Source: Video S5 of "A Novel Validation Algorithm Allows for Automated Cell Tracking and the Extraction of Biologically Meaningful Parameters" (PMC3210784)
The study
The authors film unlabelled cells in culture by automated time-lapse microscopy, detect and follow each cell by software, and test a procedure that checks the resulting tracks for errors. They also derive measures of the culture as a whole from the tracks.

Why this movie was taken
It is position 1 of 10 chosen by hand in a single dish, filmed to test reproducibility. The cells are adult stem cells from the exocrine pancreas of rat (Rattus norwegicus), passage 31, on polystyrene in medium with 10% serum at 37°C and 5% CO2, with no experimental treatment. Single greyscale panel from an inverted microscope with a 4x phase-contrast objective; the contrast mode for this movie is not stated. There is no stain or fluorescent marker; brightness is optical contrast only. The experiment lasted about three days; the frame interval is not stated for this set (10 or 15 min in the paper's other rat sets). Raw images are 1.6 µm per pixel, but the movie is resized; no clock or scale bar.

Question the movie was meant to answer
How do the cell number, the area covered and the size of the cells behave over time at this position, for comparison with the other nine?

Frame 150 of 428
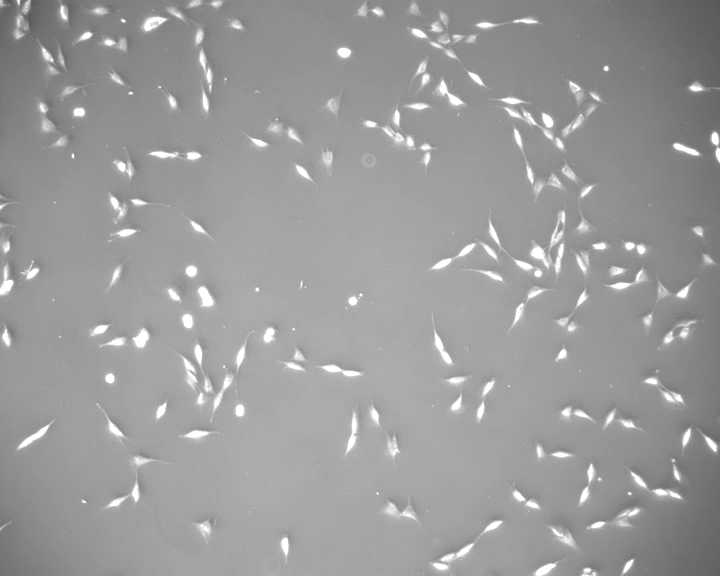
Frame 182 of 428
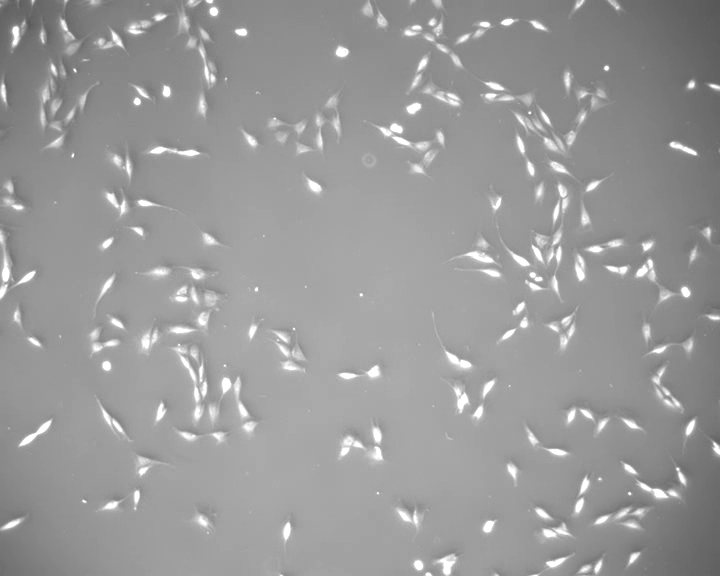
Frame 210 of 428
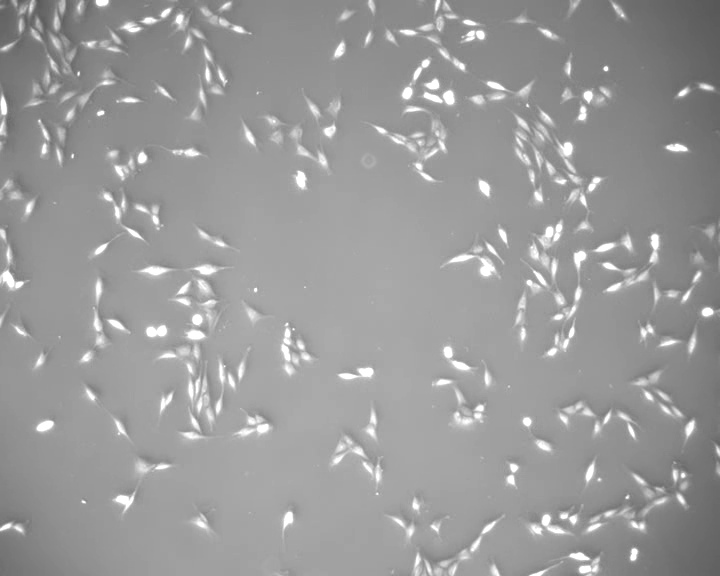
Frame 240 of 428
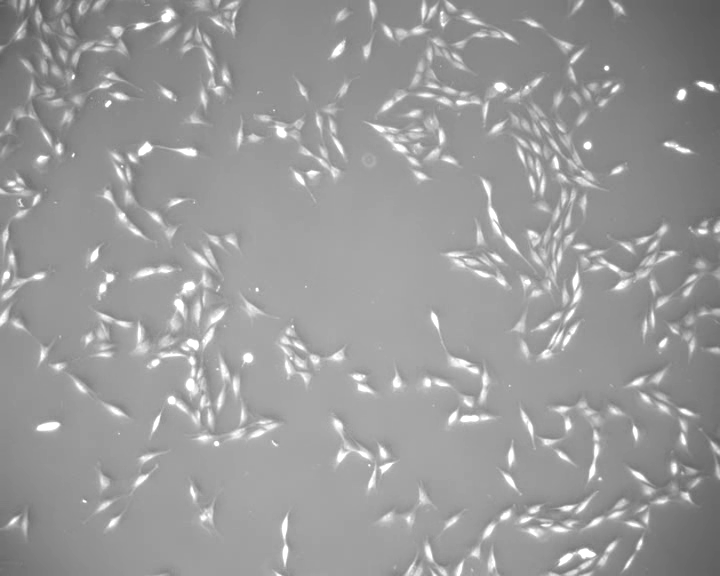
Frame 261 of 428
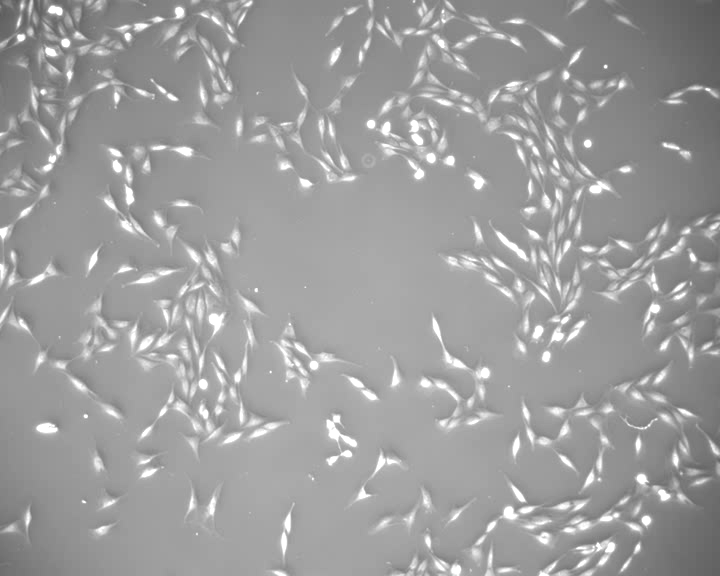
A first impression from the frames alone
A second probable failed division: a lone cell rounds, becomes an end-to-end pair-like rod, contracts into one body and never adds cells. My notes described this fate only for the lower-left body. In the close-up, the flat triangular cell present from frame 1 becomes a compact bright spindle by about frame 110 and is short and rounded at 135. From 147 to 184 it is a straight, slightly constricted rod. It is a shorter single body at 196-220, looks two-segmented around 240-309, and is compact and textured from 318-330 to the end. It hardly moves while neighbours divide repeatedly. Late cytokinesis failure giving a binucleate, arrested cell would explain this; two tightly adherent non-cycling sisters could look the same. Two cases in one small field suggest a recurrent fate at passage 31 rather than a curiosity.

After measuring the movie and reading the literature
Lone cell split in two, then no more
The lone cell in the bare patch very probably divided into two daughters that drew apart, moved together again and were not seen to divide in the remaining two days, so a failed division is not needed to explain it.

Limits first. Whether the two bodies are fully separate, and why they do not divide, cannot be tested without nuclear and membrane labels. The final count is not resolved, and one of my own tests proved unspecific.

The reader proposed that an isolated cell in the upper-right pocket tried to divide, failed late and became one arrested, probably binucleate cell. The shapes listed are mostly real; the sequence between them is different. The flat cell becomes a spindle, rounds at 131-132, turns bean-shaped and elongates from 136, as other isolated dividing cells here do. The rod is saturated, so no border shows until a notch at 156-158. At 244-312 two bodies are plain: the signal between them falls below 0.4 of the dimmer peak in 41 of 69 frames, against 1 of 90 before division, and the mask splits in two in 16 frames. One body spreads while the other stays a rod. This is one event of one, and it meets the reader's refutation for that window, about 18 h after rounding.

It does not cover the whole record. At 316-360 I see two bodies side by side, but the test that separates them also passes in the same cell before division and in 90 of 231 other unsaturated bodies, so that reading is visual only. From 361 two bodies are unresolved in 64 of 68 frames, and the outline turns into a smooth ellipse at the restart at 383. Overlap is simplest; merging, bridge regression or loss is possible.

Neither body is seen to divide in 292 frames, about 49 h on Fig S1's axis, while peak counts double about every 105 frames and most plotted lifetimes are 10-15 h. The mother was also slow. In the last four frames the body rounds and turns, so a late division is possible. Joint arrest is inferred; quiescence, senescence and a very long cycle are not separated.

In four other positions I find one clear long-lived pair, one probable and one ambiguous. That does not establish a recurrent fate. The lower-left body collapses to one sphere and is a different case.

The source paper does not describe this cell; its lifetime plots omit cells that do not divide again. Non-dividing stromal cells, sisters that stop together and slow mothers of stopped pairs are known (nearest PMC13473582). What remains is one unlabelled example in rat pancreatic cells: ordinary, of low interest, with the failed-division reading not supported.

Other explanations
1. Late cytokinesis failure giving one binucleate cell (first reader). For: rod at 136-156; compact phases; one body at the end. Against: two bodies pull apart at 244-312, about 18 h after rounding, and change shape independently. About 7% as a failure before 313.
2. Two lobes still joined by a thin bridge. For: they never leave each other; the gap is slightly above background. Against: mask separation in 16 frames and independent spreading. About 15-20%; cannot be excluded at this resolution.
3. Fusion, engulfment or bridge regression after about 313-364. For: area falls, single peak. Against: overlap or stacking looks the same; the last visible change comes at the restart at 383. About 12%.
4. One sister lost or detached. No loss event in every frame 310-428. About 5%.
5. Slow cycle rather than arrest: rounding at 425-428. About 25% for at least one sister; overlaps with the main reading.
6. Splice or drift. Shifts at restarts at most 0.3 px. Under 2%.

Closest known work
Nearest: PMC13473582 (opened, passages): lineage-traced human bone marrow stromal cells with a G0 class (undivided over 84 h), citing earlier work that pairs which both stop have slower mothers. Same pattern: slow mother, two daughters not seen to divide. Differs: tissue, species, and a longer cut-off than the 49 h here.
PMC6447157 (opened, passages): on average 16% of day-4 stromal cells undivided by day 7, with more such daughters in slow lineages. Differs: colonies, not a close pair.
PMC9708068 (opened, passages): organoid sisters jointly divide or stop (97% symmetric ignoring death). Differs: epithelium.
PMC5364389 (abstract opening only): p21 and inherited damage; a possible mechanism, untested here.
PMC3841192 (abstract opening only): bridge cutting in rat cells; relevant to rival 2.
Left as new: only one unlabelled example in rat pancreatic cells, with the pair parting and re-joining.

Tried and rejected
- My earlier use of the split test as proof of two bodies at 316-360: withdrawn. It had only saturated controls; the unsaturated pre-division cell and many other bodies also pass.
- My earlier '3 of 4 movies': withdrawn. At finer steps, position 6 (34,307) is joined by a cell coming from the right, so its two bodies need not be sisters, and position 10 (306,145) is ambiguous.
- A check's montages used the wrong box; redone in a check.
- Integrated brightness: not used, because of saturation.
- Drift and splices: no duplicates; restarts at 107 and 383 change illumination, not position.
- Persistence screen: finds both known bodies but also debris and dense patches; candidates only. Round-cell list: includes debris and repeats; examples only.
- Lower-left body: forms a pair at about 60, collapses at 186-188 to one small sphere, then elongates. A different fate; it remains a candidate for a joined pair and was not resolved here.

